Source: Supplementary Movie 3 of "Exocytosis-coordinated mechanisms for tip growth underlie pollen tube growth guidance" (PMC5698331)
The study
The authors combine mathematical modelling with live imaging of Arabidopsis thaliana pollen tubes to ask how an external guidance signal is connected to the machinery of tip growth, including the ROP1 Rho GTPase, exocytosis and the cell wall.

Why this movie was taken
It belongs to the experimental test of the guidance model. A pollen tube that has emerged from a cut stigma grows on medium (semi-in vitro assay) near gelatin beads containing the attractant peptide AtLURE1. The tube expresses CRIB4-GFP (green), a marker for active ROP1, which acts at the plasma membrane. Single-panel confocal time series. Green arrowheads added by the authors mark the peak of CRIB4-GFP on the plasma membrane. The clock (min:s) gives time after the beads were placed and runs from 00:00 to 25:55 over 202 frames, on average about 7.7 s per frame. Scale bar 5 µm. The bead position in this movie is not stated.

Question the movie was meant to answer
How does the distribution of active ROP1 at the tube tip relate, in space and time, to the direction of growth when a source of guidance signal is nearby?

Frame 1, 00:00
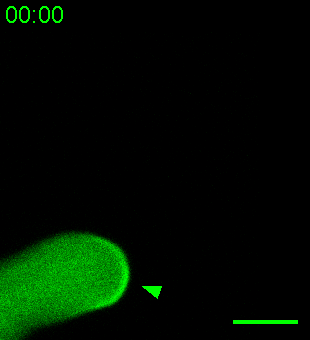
A pollen tube is a single cell that extends only at its dome, delivering sperm to the ovule. Known work places ROP1 at the centre of this. GTP-bound ROP1 at the apical plasma membrane recruits effectors that organise fine actin and calcium and direct exocytosis there. The vesicles bring membrane, soft wall pectin and probably ROP1 activators, giving positive feedback, while inhibitors such as GAPs and the stiffer wall of the shank confine the active domain. Turgor then stretches the wall where it is most yielding. AtLURE1, normally secreted by the ovule's synergid cells, is sensed by receptor kinases at the tip, which can act through ROP-activating GEFs. The experiment asks whether an outside cue moves the ROP1 domain, and whether growth follows it.

At time zero the tube already has a polarised tip: CRIB4-GFP, which binds active ROP1, forms a continuous membrane cap over the dome and fades toward the shank, above a diffuse cytoplasmic pool of probably unbound reporter. The cap is not symmetrical. It is stronger and extends further back on the tube's right flank (facing forward), where the authors mark the peak. This may foretell a right turn, but could be a spontaneous fluctuation; one frame shows neither growth nor a response to LURE.

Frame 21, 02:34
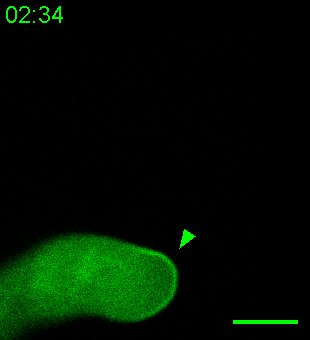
The tube turns toward the side where active ROP1 was concentrated, and then ROP1 shifts to the opposite flank. The right flank, which held the CRIB4-GFP peak at the start, bulges within the first minute, and the axis swings right. Growth comes as a burst of about 2.4 µm/min near 00:46, then slows to about 1 µm/min, for a total advance of about 3.6 µm. This supports the earlier suggestion that the asymmetry foretold a right turn. The likely link is exocytosis biased to the ROP1-rich side, softening the wall there so that turgor expands it faster, though neither vesicles nor wall is labelled.

The membrane cap fades as the burst peaks. By 01:25–01:40 it rebuilds, still strongest on the right side of the dome, with its marked peak close to the apex, and a smaller push follows. Only then does it move across the apex, and by 02:34 the marked peak is on the left shoulder. A slight concavity behind that shoulder hints that growth is starting to swing left. The active domain is therefore mobile within minutes, probably through renewed activation on one side and inactivation on the other. LURE could bias this shift, but with the bead's position unknown, spontaneous wandering remains possible.

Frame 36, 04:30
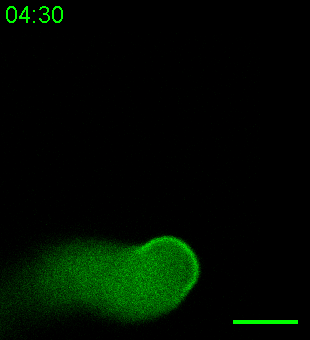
The tube now bulges to its left, from the shoulder where active ROP1 had gathered, so this second turn repeats the order of the first: ROP1 shifts, then growth follows. CRIB4-GFP stays strong on the left shoulder until 03:13. By 03:36 that shoulder swells outward, leaving a sharp notch behind it, while the membrane signal over the bulge itself is faint and persists mainly at the notch and along the rest of the dome. The bulge may dilute the domain with new membrane, or negative feedback may briefly switch ROP1 off; the movie cannot separate these.

From 03:52 the cap reforms, and by 04:30 it covers the new, narrower dome, now pointing forward and left. The former right flank has lost its distinct membrane signal and hardly expands, consistent with ROP1 inactivation and a stiffening wall, though focus drift may contribute. Rebuilding the cap on the new dome could stabilise this direction. LURE steering remains unproven.

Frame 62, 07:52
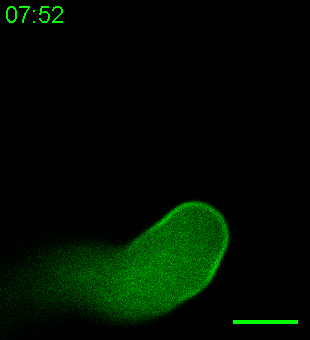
The tube commits to the left turn and builds a new shank in that direction, and active ROP1 then moves away from the inside of the bend. CRIB4-GFP is strongest along the left flank at 05:01, and the authors mark its peak close to the new apex at 05:40. Growth is slow (about 0.7 µm/min) while this cap builds, then bursts to nearly 2 µm/min around 06:11 as the cap fades. Over the interval the dome advances about 3.5 µm forward and left, and the notch opens into a straight flank, so the bulge has become the tube's new axis. This again fits ROP1 leading growth, probably through locally biased exocytosis and wall softening.

Signal at the growing apex falls to about a fifth within a minute, whereas stretching of the dome alone should leave about half. Active ROP1 is therefore probably switched off or removed as well as diluted. The cap then re-forms, brightening on the right side of the dome by 07:21. By 07:52 active ROP1 extends back along the right flank, with a weaker band on the left and a fainter apex. If the earlier order holds, the right side should expand next. This side-switching could reflect feedback searching around the axis or correction by LURE; the movie cannot yet distinguish them.

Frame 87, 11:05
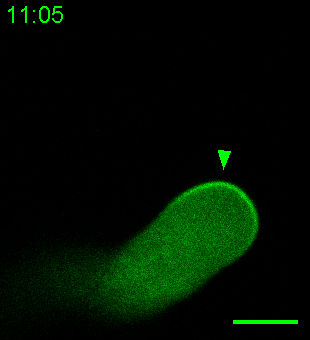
The tube fulfils the predicted swing to the right, then gathers active ROP1 on its left shoulder, starts to curve back and almost stops. Active ROP1 still lines the right flank at 08:23, although the authors mark its peak nearer the apex. By 08:54 the right side of the dome bulges, leaving a notch behind it, and the flank band then fades as this region joins the non-growing shank. Growth follows the domain again, as expected if exocytosis loosens the wall locally.

By 09:32 a strong cap covers the new dome. It falls to about a third by 10:03 while growth runs at about 1 µm/min, then rebuilds, with its marked peak left of the tube axis from 10:03 to 11:05. The left-forward side expands more than the right until about 10:40, when growth drops to about 0.3 µm/min even though the cap keeps strengthening. A strong cap therefore does not by itself mean fast growth. In other Arabidopsis tubes, persistently high active ROP1 likewise accompanies slow growth and weaker activity accompanies fast growth (PMC6030205). Wall yielding may have to catch up, but that is a guess. These alternating turns suggest repeated reorientation, but do not establish steering by LURE.

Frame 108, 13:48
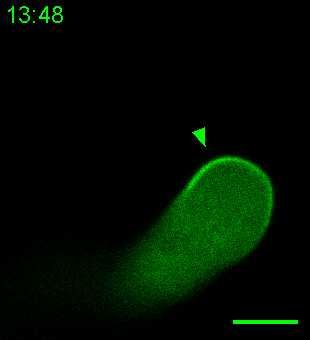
The tube breaks its near-stall with a burst of growth, fades its cap, then rebuilds active ROP1 on the left. Growth is slowest near 11:20 (about 0.3 µm/min), while CRIB4-GFP is strong and its marked peak moves closer to the apex. It then accelerates to about 1.6 µm/min by 12:10. The dome pushes mainly straight ahead, only slightly left, and narrows as the apical signal falls to about a third by 12:30. The tip advances about 2 µm over the interval. Cytoplasmic signal falls by only about a seventh, and stretching of the dome should leave about half the membrane signal, so active ROP1 is probably also inactivated or removed, as by the endocytosis reported in other Arabidopsis tubes (PMC6030205). A small change of focus could contribute.

At 12:54 thin membrane bands line both sides of the dome. By 13:24 the left shoulder dominates, and by 13:48 its band is stronger and extends back along the flank, with a weaker signal on the right. Growth has slowed again and its direction has begun to edge left. Activation probably wins locally through positive feedback on that side, which predicts further leftward expansion. A LURE source on the left would fit, but spontaneous reorientation would too.

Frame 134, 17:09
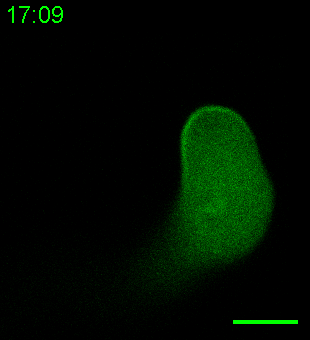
The tube makes the predicted left turn, its sharpest yet, and rebuilds the active ROP1 cap around the new axis. By 14:19 the left shoulder, where CRIB4-GFP had peaked, bulges at about 1.5 µm/min while its membrane signal fades, and by 14:57 bands flank a narrower dome with a faint apex. The apical signal almost vanishes within 45 seconds, whereas stretching of the dome should leave about half, so dilution is not enough: active ROP1 is probably also inactivated or internalised where growth is fastest. The shank dims abruptly at about the same time, so the focal plane may have shifted, but the bands on both flanks stay sharp.

The cap re-forms by 15:28, stronger on the left, and then evens out as the dome lengthens into a new shank. The tip advances about 4 µm (roughly 1.2 µm/min on average, steadier than in the preceding minutes). The old right side stays in place as a shoulder without a membrane band, so growth has been redirected rather than spread, probably because its wall stiffened once ROP1 activity left.

By 17:09 active ROP1 again favours the left flank, predicting more leftward growth. Repeated left bias makes persistent guidance more plausible, but without the bead's position it remains unproven.

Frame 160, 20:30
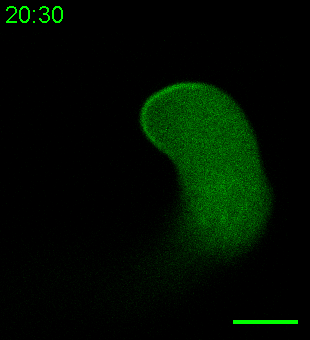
The tube makes the predicted left turn, its largest so far, and active ROP1 leads it again. CRIB4-GFP intensifies along the left flank by 17:40 and stays there through 18:50, when its marked peak sits on the left shoulder and the old apex is fainter. That shoulder then swells, and by 19:21 the membrane signal over it has dimmed but persists in the notch behind, so loss where membrane expands recurs.

The cap re-forms around the new dome by 19:59. The tip has moved about 3 to 4 µm (roughly 1 µm/min) and now points strongly left, while the right flank, without a band, becomes the outside of the bend. Cytoplasm beneath the dome is dimmer, perhaps where packed secretory vesicles exclude soluble reporter.

By 20:30 active ROP1 favours the outer, right-hand side of the new axis and retreats from the notch, predicting a partial swing back. Successive left turns strengthen the case for a lasting cue, but do not locate LURE.

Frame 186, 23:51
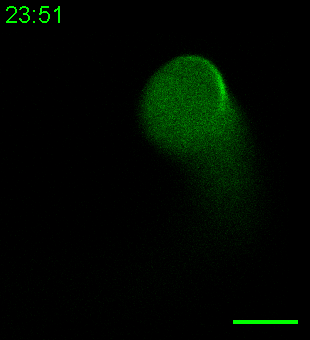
The tube swings back as predicted, but much further than a partial correction, because active ROP1 migrates right round the dome. CRIB4-GFP, already biased to the outer side of the bend, disappears from the former left-facing apex by 21:40, and the authors mark its peak progressively further right from 20:38 to 22:11. Growth direction follows within about half a minute and turns right by some 80–90°, undoing the last left turn and passing beyond it. The left edge then hardly moves, while the forward part of the dome advances about 2 µm (roughly 0.6 µm/min net in this plane), leaving a concavity on the right. Exocytosis and wall yielding have probably shifted with the domain.

The right-hand band persists along that concavity from about 22:00 and strengthens sharply after 23:36, so that by 23:51 it is the brightest membrane signal on the dome, while cytoplasmic signal hardly changes. This suggests local activation reinforced by positive feedback. The shank and left edge blur from about 22:20 as the tube leaves the focal plane, so some later growth and left-side signal may be missed; the left apex had lost its band before this.

The band predicts more growth to the right. So large a reversal argues against a steady leftward cue; correction after overshoot, or spontaneous reorientation, remains possible.

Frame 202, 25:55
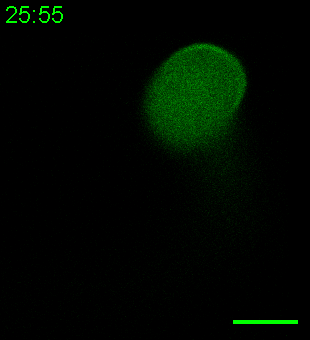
The tube extends its rightward swing with a distinct right bulge, and active ROP1 again leads it. CRIB4-GFP holds its strong right-flank band through 24:30. By 24:53 that flank swells outward as its band fades, and the left edge barely moves. The right-forward dome gains about 1.7 µm (roughly 0.8 µm/min in this plane), probably because exocytosis has softened its wall. The band was already strong at 23:51, about a minute before the bulge was clear, although the axis was swinging gradually right throughout.

The cap re-forms by 25:17, from the apex around the new right shoulder, then dims by 25:55 while the cytoplasm stays bright. During the bulge the membrane signal falls to about a fifth within half a minute, far more than the slight stretching of the dome explains. The repeated build, bulge and dim pattern therefore fits positive feedback followed by inactivation or removal of active ROP1, though the tube is leaving the focal plane.

Across the movie, ROP1 redistribution repeatedly precedes growth toward the same side, typically by about half a minute, supporting ROP1 as a steering intermediate. Without the bead's position or a bead-free control, this movie cannot show that LURE set the direction.

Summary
A pollen tube steers by choosing where its dome expands. Known work shows that active ROP1 at the apical membrane directs exocytosis, which adds membrane and soft wall that turgor stretches. Here CRIB4-GFP shows the active domain forming, moving and fading repeatedly. It began on the right flank (00:00), and the tube bulged right within a minute. It moved to the left shoulder by 02:34, and a left bulge followed at 03:36. A right-flank band (07:52) preceded a right bulge (08:54). Left-sided domains then preceded left turns at 14:19 and 19:21, leaving the tube strongly bent by 20:30. The domain then migrated round the dome to the right, and growth followed through some 80–90° by 23:51, with a further right bulge at 24:53. Advance averaged about 0.6–1.4 µm/min but was pulsed, from about 2.4 µm/min (00:46) to a near-stall of 0.3 µm/min (11:20). Older flanks lost their membrane band and stopped expanding, probably because their walls stiffened. Exocytosis, wall mechanics and LURE itself were not visualised.

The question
The movie answers this partly. It clearly shows that active ROP1 accumulates off-axis and that growth then turns toward that side. Across the movie the direction of the ROP1 domain leads that of growth by about half a minute (roughly 20–45 s), and individual bulges become obvious up to about a minute later. The best evidence is 00:00 to 01:00, 02:34 to 03:36, 07:52 to 08:54, 13:48 to 14:19, 18:50 to 19:21 and 23:51 to 24:53. The amount of active ROP1 behaves differently from its position: the cap is often strong when growth is slow and fades as growth bursts, so the domain predicts where the tube grows better than how fast it is growing at that moment. The authors describe such tubes as turning toward LURE beads, and in their simulation a cap follows a moving source. This movie alone does not show that LURE positions the domain: the bead is not located, turns go both ways, and there is no bead-free control. Sequence in one tube also does not prove causation.

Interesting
First, the membrane signal dims over the growing dome during bursts (06:27, 10:03, 12:30, 14:42, 19:13), then re-forms. It commonly falls to a third or less within a minute, whereas stretching of the dome should leave half or more, so dilution alone is unlikely. Inactivation by GAPs could explain it, or endocytic removal of active ROP1 with REN4, reported in other Arabidopsis tubes (PMC6030205). I am confident of the pattern but not the cause, because small focus shifts occur. A neutral membrane marker imaged alongside CRIB4-GFP, in normal, ROP-GAP mutant and ren4 tubes, would test it.

Second, active ROP1 lingers in the notch behind a new bulge (03:36, 19:21). Slow membrane expansion may spare it there, or curvature may favour activation. I am moderately confident it is real. Tubes bent in microchannels, with photobleaching at the notch, could separate these.

Third, a zone of dimmer cytoplasm under the dome comes and goes from 00:38 until the tube leaves focus, and is deepest about 20–25 s after growth bursts. Packed secretory vesicles may exclude soluble reporter there. Depletion by recruitment to the membrane is less likely, because the zone tends to be darker when the cap is faint. My confidence in the cause is low; free fluorescent protein imaged with a RabA4 vesicle marker would test it.

